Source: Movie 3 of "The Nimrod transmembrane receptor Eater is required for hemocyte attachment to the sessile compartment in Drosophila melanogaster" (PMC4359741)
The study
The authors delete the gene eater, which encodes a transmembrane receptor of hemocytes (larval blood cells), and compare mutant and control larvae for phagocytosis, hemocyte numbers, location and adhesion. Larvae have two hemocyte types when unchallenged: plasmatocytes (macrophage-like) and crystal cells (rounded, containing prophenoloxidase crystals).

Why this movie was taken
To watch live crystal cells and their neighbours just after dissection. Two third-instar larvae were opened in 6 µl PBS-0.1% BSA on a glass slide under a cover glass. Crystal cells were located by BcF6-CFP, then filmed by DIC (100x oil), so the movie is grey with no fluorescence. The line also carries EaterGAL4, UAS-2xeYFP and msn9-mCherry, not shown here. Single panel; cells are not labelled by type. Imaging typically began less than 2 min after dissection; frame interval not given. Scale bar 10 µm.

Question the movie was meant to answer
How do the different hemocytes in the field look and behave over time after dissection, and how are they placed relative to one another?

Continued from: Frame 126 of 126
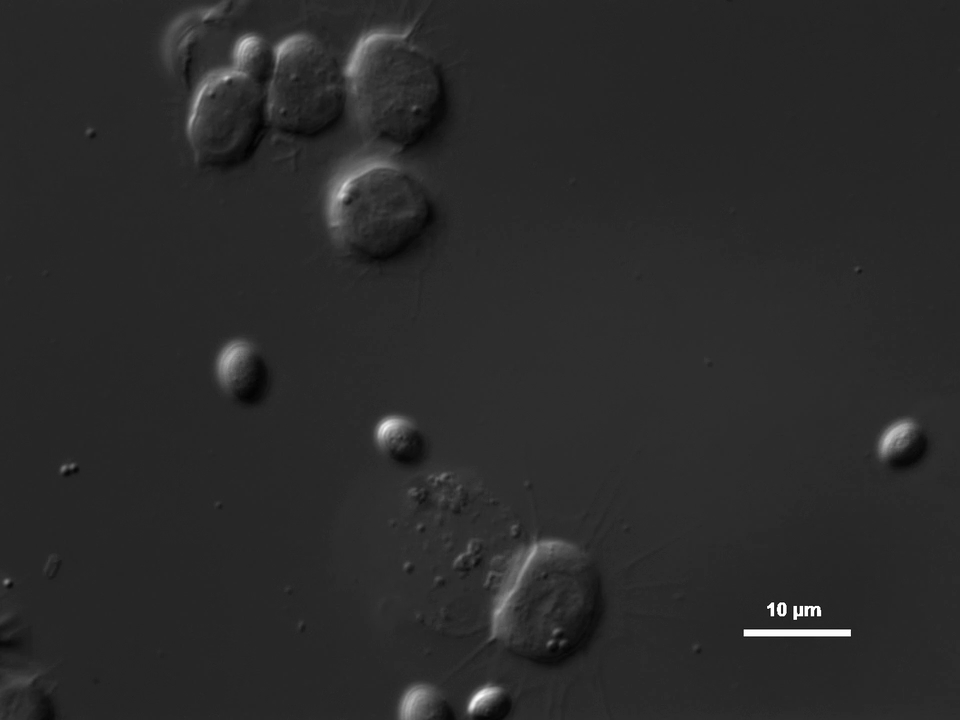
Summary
Larval hemocytes divide the labour. Plasmatocytes adhere and engulf, while crystal cells store prophenoloxidase for melanization and can release it by rupturing. The frame interval is unknown, so times are frame numbers.

The hemocytes were already gripping the glass when the movie began. By about frame 10, when the image becomes fine enough, the granule-bearing neighbour of the grooved cell, a likely plasmatocyte, had a thin ribbed lamella reaching 2–3 µm beyond its body, and several upper cells had filopodia. The lamella then changed little, but from about frame 50 radial processes grew past its edge, with tips 5–6 µm from the body by frame 59 and roughly 9 µm by frame 90, while the body stayed in place.

The grooved cell, very likely a crystal cell, kept its slab-like inclusions through frame 59. From about frame 70 the slabs became faceted; its outline then swelled by about 2.5 µm, and it collapsed abruptly between frames 84 and 85. The last slab dissolved by about frame 97, leaving a granular ghost that persisted to frame 126 without visible darkening. The other hemocytes stayed intact, and no engulfment was visible.

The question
The movie answers this partly. The probable crystal cell was large, smooth-edged and filled with slabs, and it put out no visible processes (frames 1–59). It then swelled, lysed and lost its inclusions (frames 70–97). The likely plasmatocytes extended processes, most clearly the neighbour and the largest cell of the upper group, and all survived to frame 126.

The crystal cell was pressed flat against one plasmatocyte from the first frame until shortly before lysis. The upper cells formed a separate loose group. This contact may predate dissection or result from crowding on the slide. Cell types are inferred without CFP, and one pair cannot establish a general arrangement, the genotype or Eater's role; in the companion movie a rounded cell with inclusions also bursts beside intact neighbours.

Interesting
1. The plasmatocyte's face toward the crystal cell stayed straight after its partner vanished (frames 85–126). Its cortex or anchors at both ends may hold that shape, independently of pressure from the partner. The persistence is clear; the mechanism is a guess. Film labelled actin and adhesion proteins, then cut the anchoring processes with a laser.

2. Faceting, then swelling, came before collapse, so the inclusions may begin to dissolve inside a cell that is still closed; in other work, prophenoloxidase crystals can dissolve into the cytosol when intracellular pH falls (PMC11236712). The slab nearer the plasmatocyte outlasted the other. Buffer may enter unevenly, or the contact may shield that side. The order is fairly clear, but the cause is uncertain and it is one event. Vary osmolarity, add a membrane-impermeant dye and a pH reporter, and compare isolated with paired crystal cells.

3. The ghost kept its granules and a faint rounded halo whose edge lies close to where the swollen cell margin had reached, and the adjacent plasmatocyte did not engulf it. A membrane probably remains, though released protein may also gel; engulfment may simply need longer. I am moderately sure that something retains the debris. Label membrane and prophenoloxidase, use phosphatidylserine reporters, and film longer in richer medium.

